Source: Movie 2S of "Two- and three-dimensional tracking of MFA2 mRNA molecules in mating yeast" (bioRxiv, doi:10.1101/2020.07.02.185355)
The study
The authors film fluorescently tagged mRNA granules in living budding yeast (S. cerevisiae) treated with the mating pheromone α-factor, which makes a cell grow a single protrusion called a shmoo. They follow individual granules in 2D and 3D to describe how they move.

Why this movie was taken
It shows PGK1 mRNA, from a housekeeping gene, used as a control unrelated to mating. The mRNA carries U1A-binding sites and is labelled by U1A-GFP; granules appear white/grey over a faint cell outline. Cells had 3 nM α-factor for 2 h. The strain is ySA061 in the text but ySA056 in the caption. Confocal z-stacks (0.5 µm steps) were taken every 3.5 s for 97.6 s and are shown as 3D projections, sped up. Coloured lines are software-drawn tracks of three granules; their colour encodes time (bar, bottom right). Clock at bottom left; scale bar 2 µm. Single panel.

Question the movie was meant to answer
How do individual PGK1 mRNA granules move in a pheromone-treated cell, how far do they go from where they started, and in which parts of the cell?

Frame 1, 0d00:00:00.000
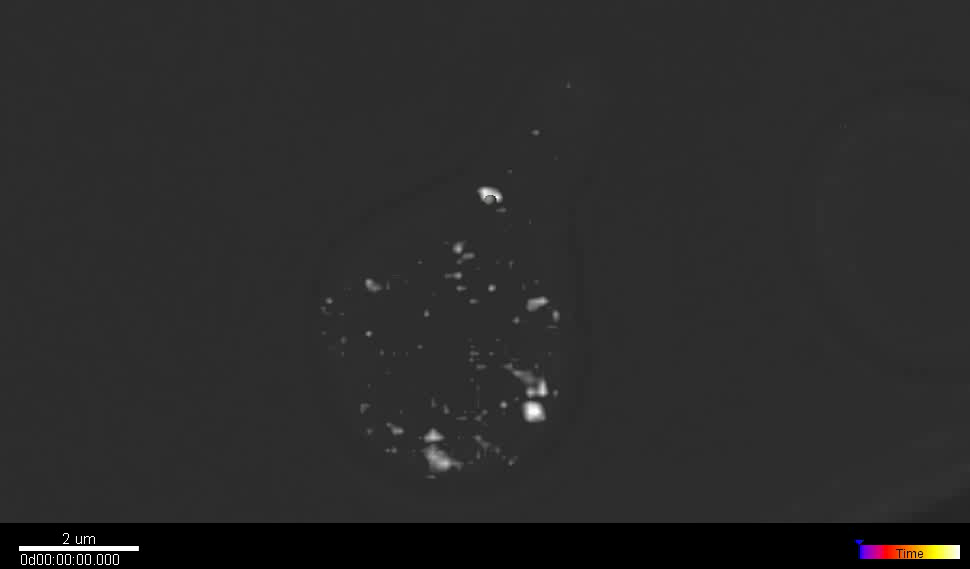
This is a budding yeast cell that has responded to α-factor by polarising. In yeast generally, the pheromone receptor triggers a MAPK cascade that arrests the cell cycle and, acting through Cdc42, directs actin cables and secretion to one site, building the shmoo. The faint outline is pear-shaped, a rounded body tapering into a protrusion, so this response is well under way.

PGK1 mRNA encodes a glycolytic enzyme that is needed throughout the cytoplasm and has no known mating role. U1A-GFP bound to its tagged transcripts reports where they gather. The brightest granules probably hold several mRNAs. They could be P-bodies, but in unstressed yeast other glycolytic mRNAs (PDC1, ENO2) gather in granules that lack decay machinery and appear to be translated (PMC4536303), and nothing here separates the two. The faint specks could be smaller particles or thresholded background. The movie tests whether such granules diffuse locally, stay corralled or travel toward the shmoo, as actin-based transport might produce.

At time zero most granules lie in the cell body, with bright ones along one flank and at the end away from the shmoo. One bright granule, already carrying a tracking marker, sits where the body narrows toward the protrusion, and only faint specks lie beyond it. The sparse mid-body may reflect the vacuole or nucleus excluding granules, though neither is labelled. PGK1 granules therefore show no accumulation at the tip; how they move cannot yet be judged.

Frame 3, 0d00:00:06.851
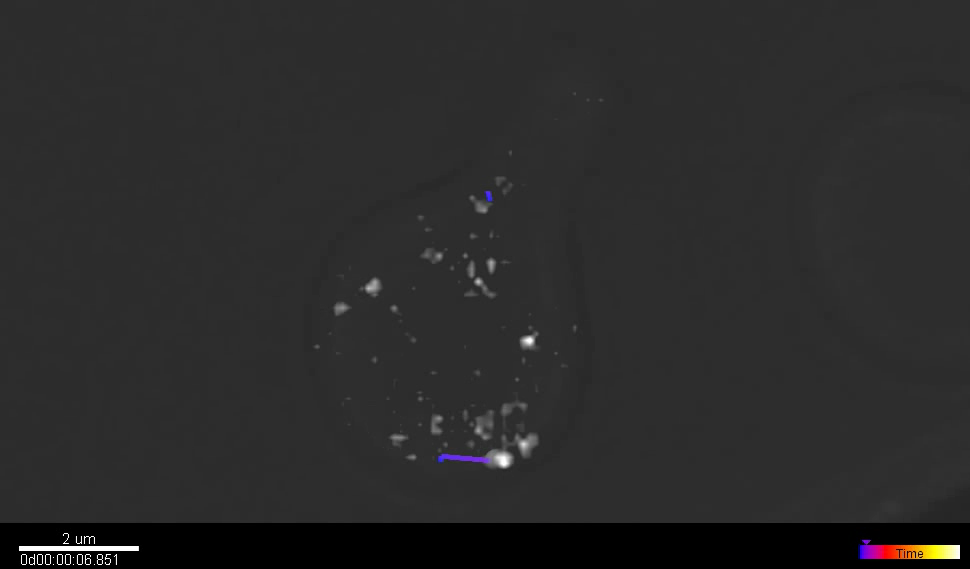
The PGK1 granules are mobile on a scale of seconds, but those tracked show no directed run toward the shmoo. At the end of the cell away from the protrusion, one granule has a track of nearly 1 µm, running sideways along the rear of the cell. Almost all of that distance is a single step between z-stacks. Diffusion through the thin cytoplasm beside a large organelle could produce such a step, as could a brief pull or cytoplasmic flow; one jump cannot separate these. The link is also uncertain: the bright granule formerly on the nearby flank is gone from its place and lay about as close to the new position.

The granule where the body narrows toward the shmoo has a track of only 0.1–0.2 µm, and the signal there is now dimmer and split into patches. It may have rearranged or lost signal, and its tracking may have stopped. The mid-body stays sparse, supporting exclusion by a vacuole or nucleus, and the protrusion still holds only faint specks.

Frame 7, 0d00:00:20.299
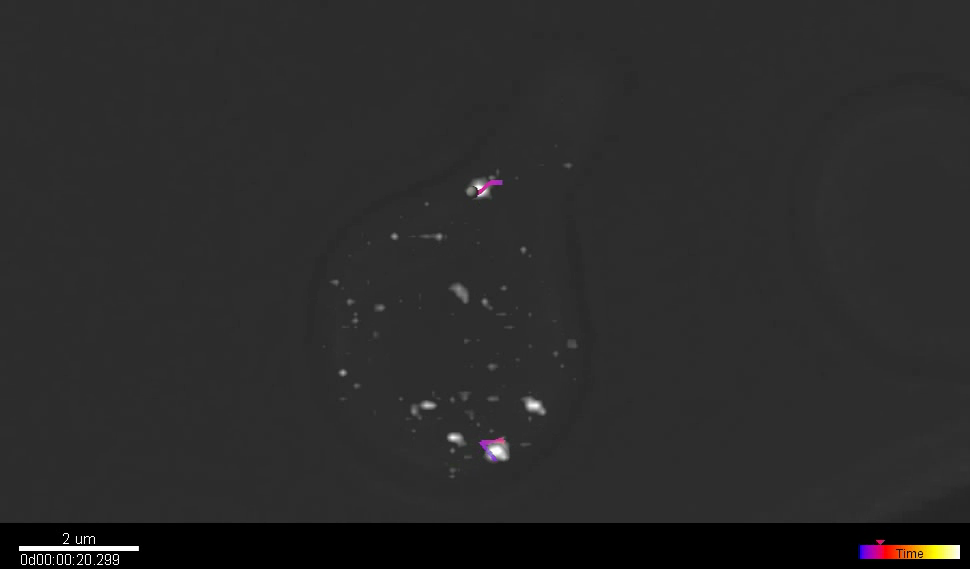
The two tracked PGK1 granules keep moving but reverse direction and stay local, which fits diffusion hindered by crowded cytoplasm, or loose tethering, better than motor-driven transport. The granule at the base of the shmoo shifts about 0.3 µm toward the protrusion, then returns by roughly 0.5 µm, ending about 0.2–0.3 µm from where it began. Its signal is bright again, so the earlier dimming was temporary and its tracking had not stopped. After its one long jump, the rear granule moves inward and then sideways in steps of 0.3–0.4 µm, still at the end away from the shmoo. The track's oldest part is no longer drawn, so the visible line understates the total path.

An untracked bright granule now sits on the rear flank; it may be the one previously about 1 µm nearer the shmoo, though its identity is uncertain. Many fainter patches in the body have faded or shifted, through movement, remodelling or thresholding. The protrusion still holds only specks, so PGK1 shows no enrichment there.

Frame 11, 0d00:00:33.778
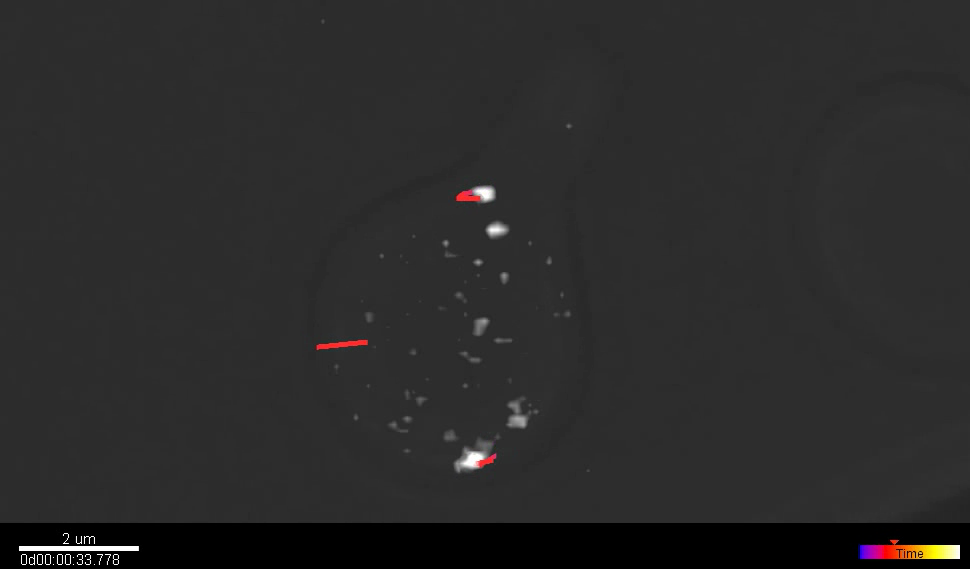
The PGK1 granules are still exploring small territories, and neither long-followed granule heads up the shmoo. The granule at the shmoo base moves about 0.3–0.4 µm away from the protrusion side, then doubles back to within roughly 0.1–0.2 µm of its position 13 s earlier. The rear granule slides about 0.4 µm along the back of the cell. This strengthens the case for confined diffusion or loose tethering.

A third track has appeared by 27 s, a single link of about 0.85 µm from the cell edge inward along the flank. No bright granule lay on that path at 20 s, only the marker is seen at its end at 27 s, and nothing bright is there now. The marker could have covered a small granule, but the link may equally be wrong, so it is weak evidence for fast transport.

A second bright granule now sits about 0.6 µm bodyward of the shmoo-base one. It could have arrived, split off or assembled between stacks. The rear-flank granule stayed put, then dimmed into patches, suggesting changing mRNA content or detection. The protrusion retains only a speck.

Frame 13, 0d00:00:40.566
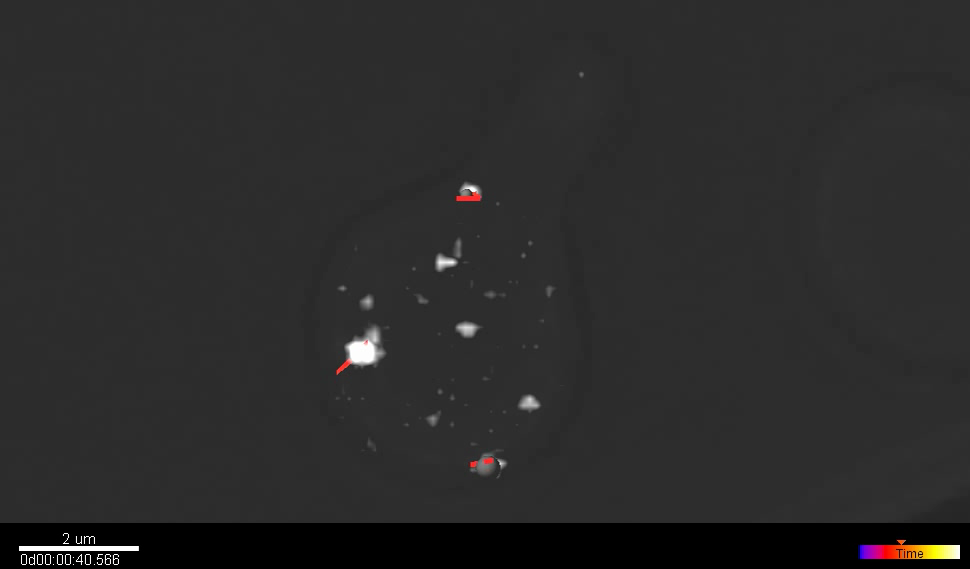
A very bright PGK1 granule has appeared on the flank within 7 s, at the third track. It is the brightest object seen so far, saturated and about twice the summed signal of any earlier granule, where nothing bright was visible at 34 s or before. Gathering that much mRNA in seconds seems unlikely, so a large assembly coming into the detected depth, or crossing the display threshold, is more probable; fusion of smaller granules cannot be excluded.

The track links it to the earlier third position: it runs about 0.7 µm obliquely toward the cell edge and rear, then back, ending within 0.2 µm of where it was. No granule was seen along the way, so this identity and its reversal rest on the tracking alone.

The shmoo-base granule shifts only about 0.25 µm, and the rear granule slips back a similar distance and dims, though its marker hides part of it. Reversals at these two sites favour hindered diffusion or loose tethering over sustained motor-driven transport.

The untracked granule bodyward of the shmoo base is gone; one about 1 µm away, deeper in the body, may be the same. A mid-body granule persists, so any organelle exclusion there is incomplete in projection. A lone speck near the shmoo tip is too faint to show delivery.

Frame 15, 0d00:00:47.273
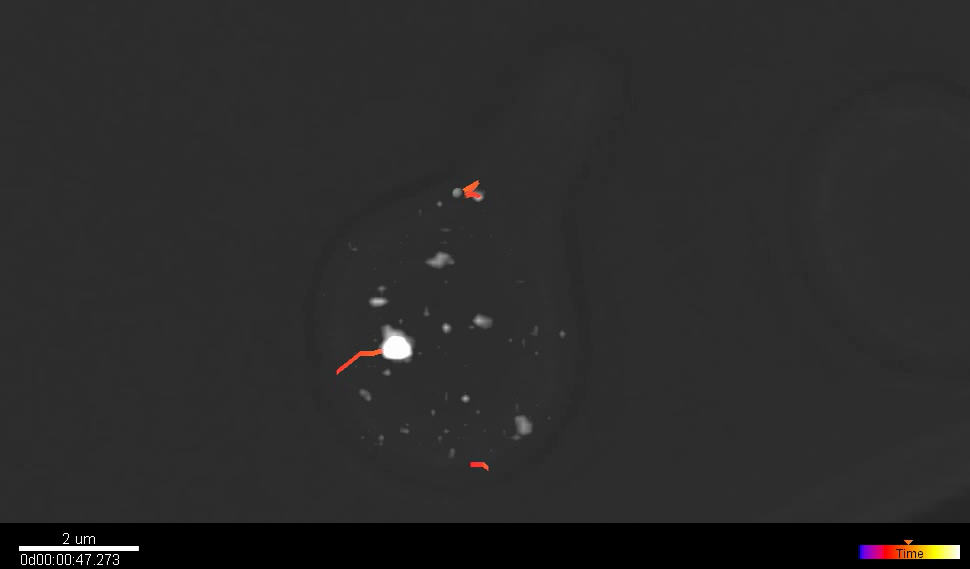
The third tracked PGK1 granule now makes the most persistent movement of this stretch. It goes about 0.55 µm further inward from the flank, extending a drawn path of roughly 1.1 µm from near the cell edge toward mid-body; the granule itself has been visible only for this last part. This qualifies my earlier reading of a reversal, although a few aligned steps can arise from diffusion. The run points across the cell rather than up the shmoo, so it gives no sign of pheromone-directed delivery. The granule stays very bright as it moves, so it probably remains one large mRNA assembly.

The shmoo-base granule dims but only zigzags in steps of 0.2–0.4 µm, still consistent with confinement or loose tethering. The rear granule has dropped below detection, leaving just its track; it may have dispersed, or its signal may be temporarily lost, as happened to the shmoo-base granule at 7 s.

Untracked granules in the body shift 0.4 µm or less. The speck near the shmoo tip is gone, making noise or a transient particle likelier than accumulation there.

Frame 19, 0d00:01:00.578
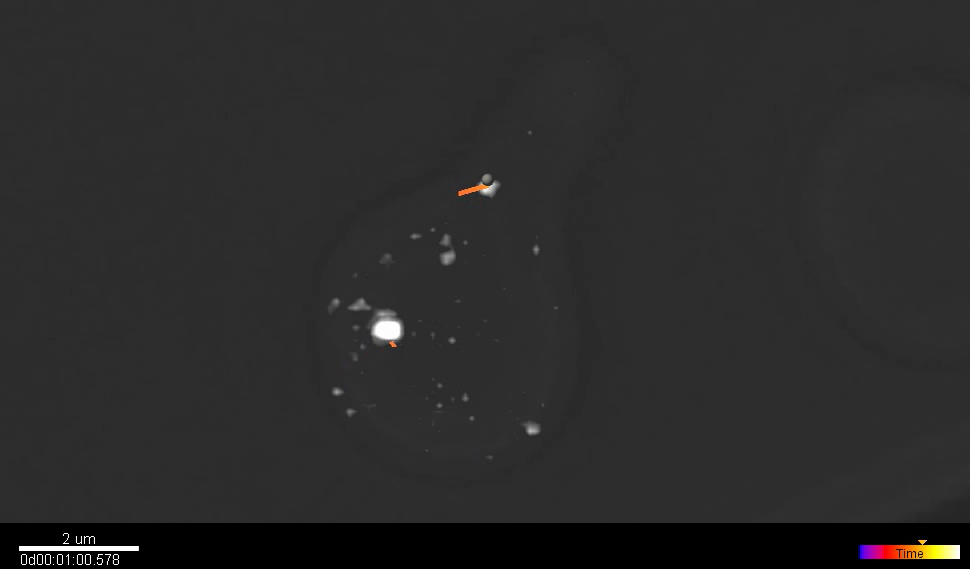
The third tracked PGK1 granule has stopped its inward run. It shifts only about 0.1 µm by 54 s, then about 0.25 µm in a new direction, obliquely toward the shmoo end and slightly back toward the flank. Losing direction this way fits a chance run of diffusive steps, or a brief pull that ended, better than sustained motor transport. It stays intensely bright, so it probably remains one large mRNA assembly.

The shmoo-base granule fades almost completely at 54 s, then brightens again after moving about 0.5 µm back toward the protrusion, still within its usual territory. A mid-body granule fades and reappears at nearly the same place over the same seconds. Such shared, rapid recovery points to a detection or depth effect more than to granules disassembling and reforming.

The rear granule has not returned and its track has expired, so its fate is unknown. An untracked granule on the rear flank shifts outward and shmooward by 0.5–0.6 µm, then returns almost to its start. The protrusion holds only isolated specks, so PGK1 mRNA still shows no enrichment there.

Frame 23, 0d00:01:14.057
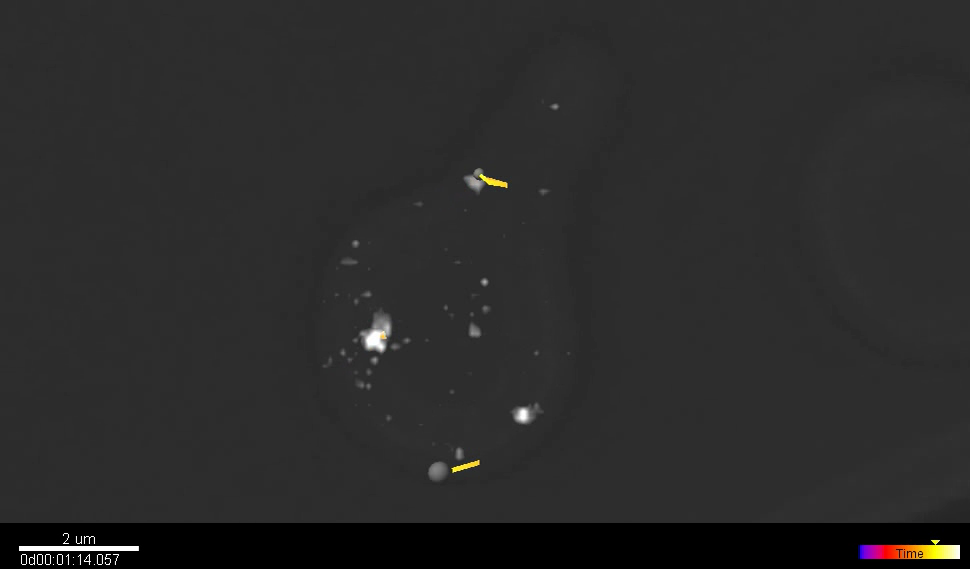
The PGK1 granules keep wandering within local territories, and those followed longest still make no sustained run up the shmoo. The shmoo-base granule drifts about 0.2 µm across the neck, then swings back about 0.4 µm. Yet another reversal fits hindered diffusion or loose tethering. The third tracked granule shifts only about 0.2 µm, but changes from compact to lobed and irregular. It may be several mRNA assemblies touching or loosening, though projection of overlapping particles could look the same.

My earlier note left the rear granule's fate unknown; a marker now reappears there with a step of roughly 0.7 µm along the rear edge. No granule stands out beneath or beside it, after almost 30 s without signal, so that the same granule has recovered is doubtful.

The untracked rear-flank granule moves about 0.4 µm shmooward, partly returns and brightens. Mid-body granules are rearranged too much to match confidently. One speck lies farther up the protrusion, showing that particles may enter it, but not enrichment or directed delivery.

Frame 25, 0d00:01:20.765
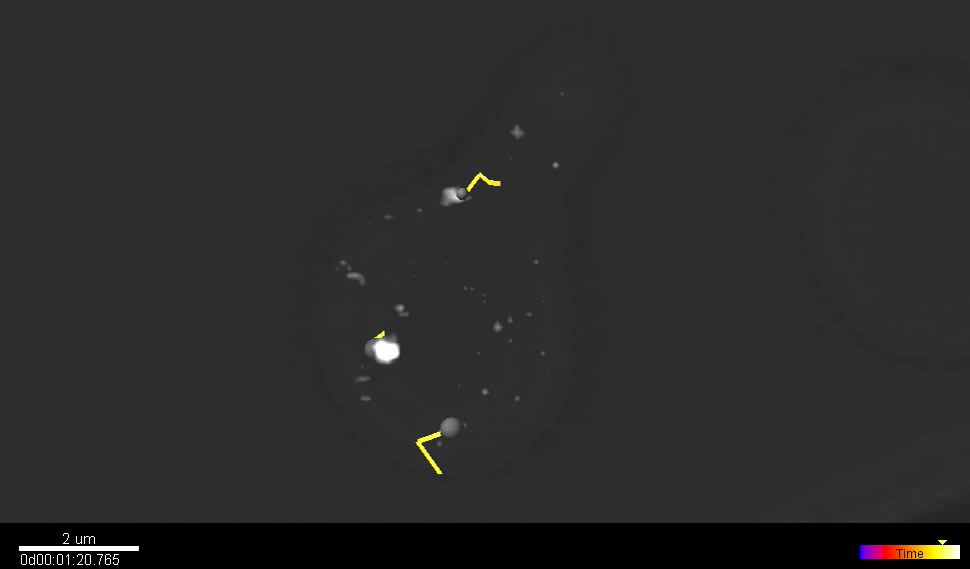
The tracked PGK1 granules still change direction with nearly every step, and none is delivered up the shmoo. The shmoo-base granule, last seen swinging toward the protrusion, now moves about 0.4 µm bodyward along the cell edge, as expected for hindered diffusion or loose tethering.

The third granule moves only about 0.25 µm but is compact and intensely bright again, its dimmer lobe nearly gone. Its mRNA assemblies may have drawn together, or a second particle may have moved out of overlap; a small patch about 0.4 µm from the old lobe is a possible candidate.

The rear track leaves the cell edge and turns inward in two steps of about 0.6 µm. No clear granule signal is visible around its marker, so these large steps are weak evidence for fast movement.

The bright untracked rear-flank granule is gone, leaving faint specks. Given earlier recoveries, it may be undetected rather than disassembled. The protrusion holds a few specks, one slightly larger in its lower part, but still no enrichment.

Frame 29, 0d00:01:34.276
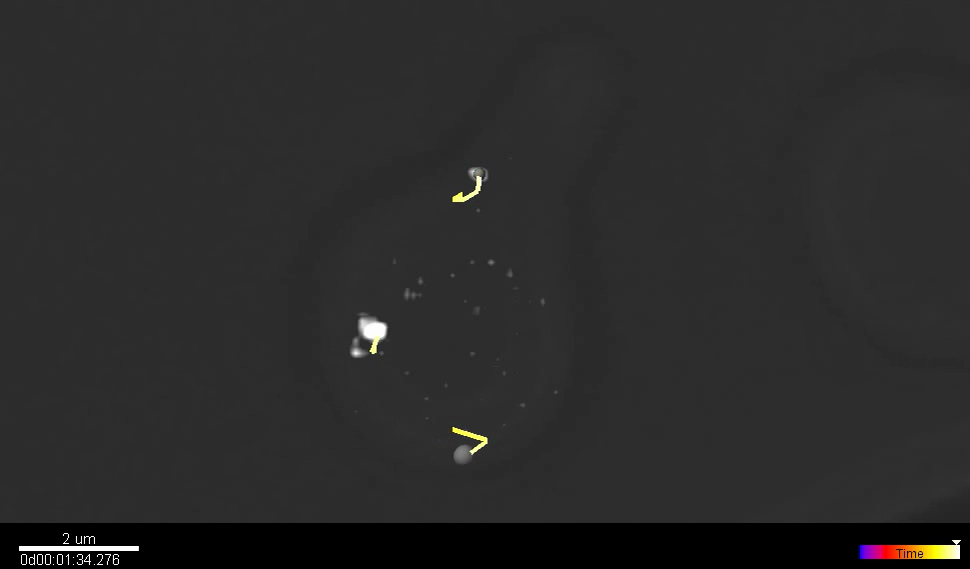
Near the end of the recording, the PGK1 granules are still confined to local wandering, with no delivery into the shmoo. The shmoo-base granule dims while reversing its bodyward move, then returns about 0.6 µm toward the protrusion, almost exactly to the spot it occupied 20 s earlier. Revisiting one site fits corralled diffusion or loose tethering better than motor-driven transport, though the tether itself is unseen.

At 88 s signal drops across the whole cell, and even the long-bright third granule shrinks to a rim around its marker, then recovers by 94 s. This shared dip points to detection or depth rather than granules dissolving together. The third granule shifts about 0.2 µm at first, then 0.35–0.45 µm shmooward along its flank, and it is lobed again with a separate patch beside it. A small patch lay about 0.5 µm away at 88 s, so particles may touch and part here, or merely overlap in projection.

The rear track doubles back toward the cell edge in steps of 0.5–0.65 µm, still without clear signal, so those steps remain doubtful. Mid-body patches appear and fade within seconds. The protrusion's specks are gone, consistent with transient particles or noise rather than PGK1 enrichment.

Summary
Α-Factor has polarised this yeast cell into a body and shmoo, while its U1A-GFP-labelled PGK1 mRNA stays mostly in the body. In yeast generally, pheromone signalling through Cdc42 orients actin and secretion toward the shmoo. A glycolytic mRNA has no obvious need for that route, and none is evident here.

At 0 s, granules sit along one flank, at the rear and at the shmoo base. The shmoo-base granule reverses repeatedly in steps of about 0.2–0.6 µm, fades at 54 s and recovers, and remains at the neck at 94 s. The rear granule makes one uncertain jump of nearly 1 µm by 7 s, then moves locally; its signal disappears by 47 s, so its later track is doubtful. A third track starts by 27 s with no bright granule on it; a very bright granule appears there between 34 and 41 s, moves about 0.55 µm inward by 47 s, then slows and alternates between compact and lobed. Cell-wide dips at 54 and 88 s show that detection fluctuates. The shmoo holds only transient specks. Hindered diffusion or loose tethering explains most of this.

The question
Partly answered. Tracked PGK1 granules make short, frequently reversing moves without a sustained run up the shmoo. The shmoo-base granule stays within about 0.6 µm of its start and ends 0.4–0.5 µm away; its mean squared displacement rises to about 0.2 µm² by 13 s and rises no further at lags up to about 50 s, as confinement predicts, though from one track. The third granule's drawn path spans about 1.1 µm by 47 s, half of it with the granule visible, followed by local movement. The rear track covers roughly 1 µm, but its links are uncertain. Granules occupy the rear, flanks, mid-body and neck, not the shmoo tip. In the companion MFA2 movie most bright granules also stay in the body, and one faint granule is tracked into the shmoo, its last leg a single link of about 2 µm. So three PGK1 tracks in one cell cannot exclude rare delivery, and images only every 6.7 s, dropouts and projection leave brief transport unresolved.

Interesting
First, one granule lingers at the shmoo base throughout and returns to one site after 20 s. Elsewhere, single FBA1 mRNPs, another glycolytic transcript, diffuse at about 0.05 µm²/s in glucose-fed yeast (PMC4811765), enough to carry them well beyond this territory. Cortex, ER or organelle crowding, or the granule's own size, might hold it there. Confidence is moderate for retention, low for tethering. Faster 3D tracking with ER, vacuole and septin markers, with and without latrunculin, would test this.

Second, the flank granule appears within 7 s, at about twice the summed signal of any earlier granule, while many other patches have faded by 94 s. PGK1 mRNA may be gathering into one assembly, as a P-body or as a granule of translating mRNA like those of other glycolytic transcripts (PMC4536303), but so abrupt an onset suggests depth or display thresholding, and bleaching could explain the fading. Confidence in gathering is low. Summed intensity in unthresholded stacks, Dcp2 co-imaging, probe-only controls and smFISH against the coding region would distinguish mRNA gathering from reporter artefacts or retained decay fragments.

Third, that granule is lobed at 74 s, compact at 81 s and lobed with a neighbouring patch at 94 s. Assemblies may touch and part, or merely overlap in projection. Confidence is low to moderate. Faster, finer z-sampling and two-colour mRNA labelling would test exchange.

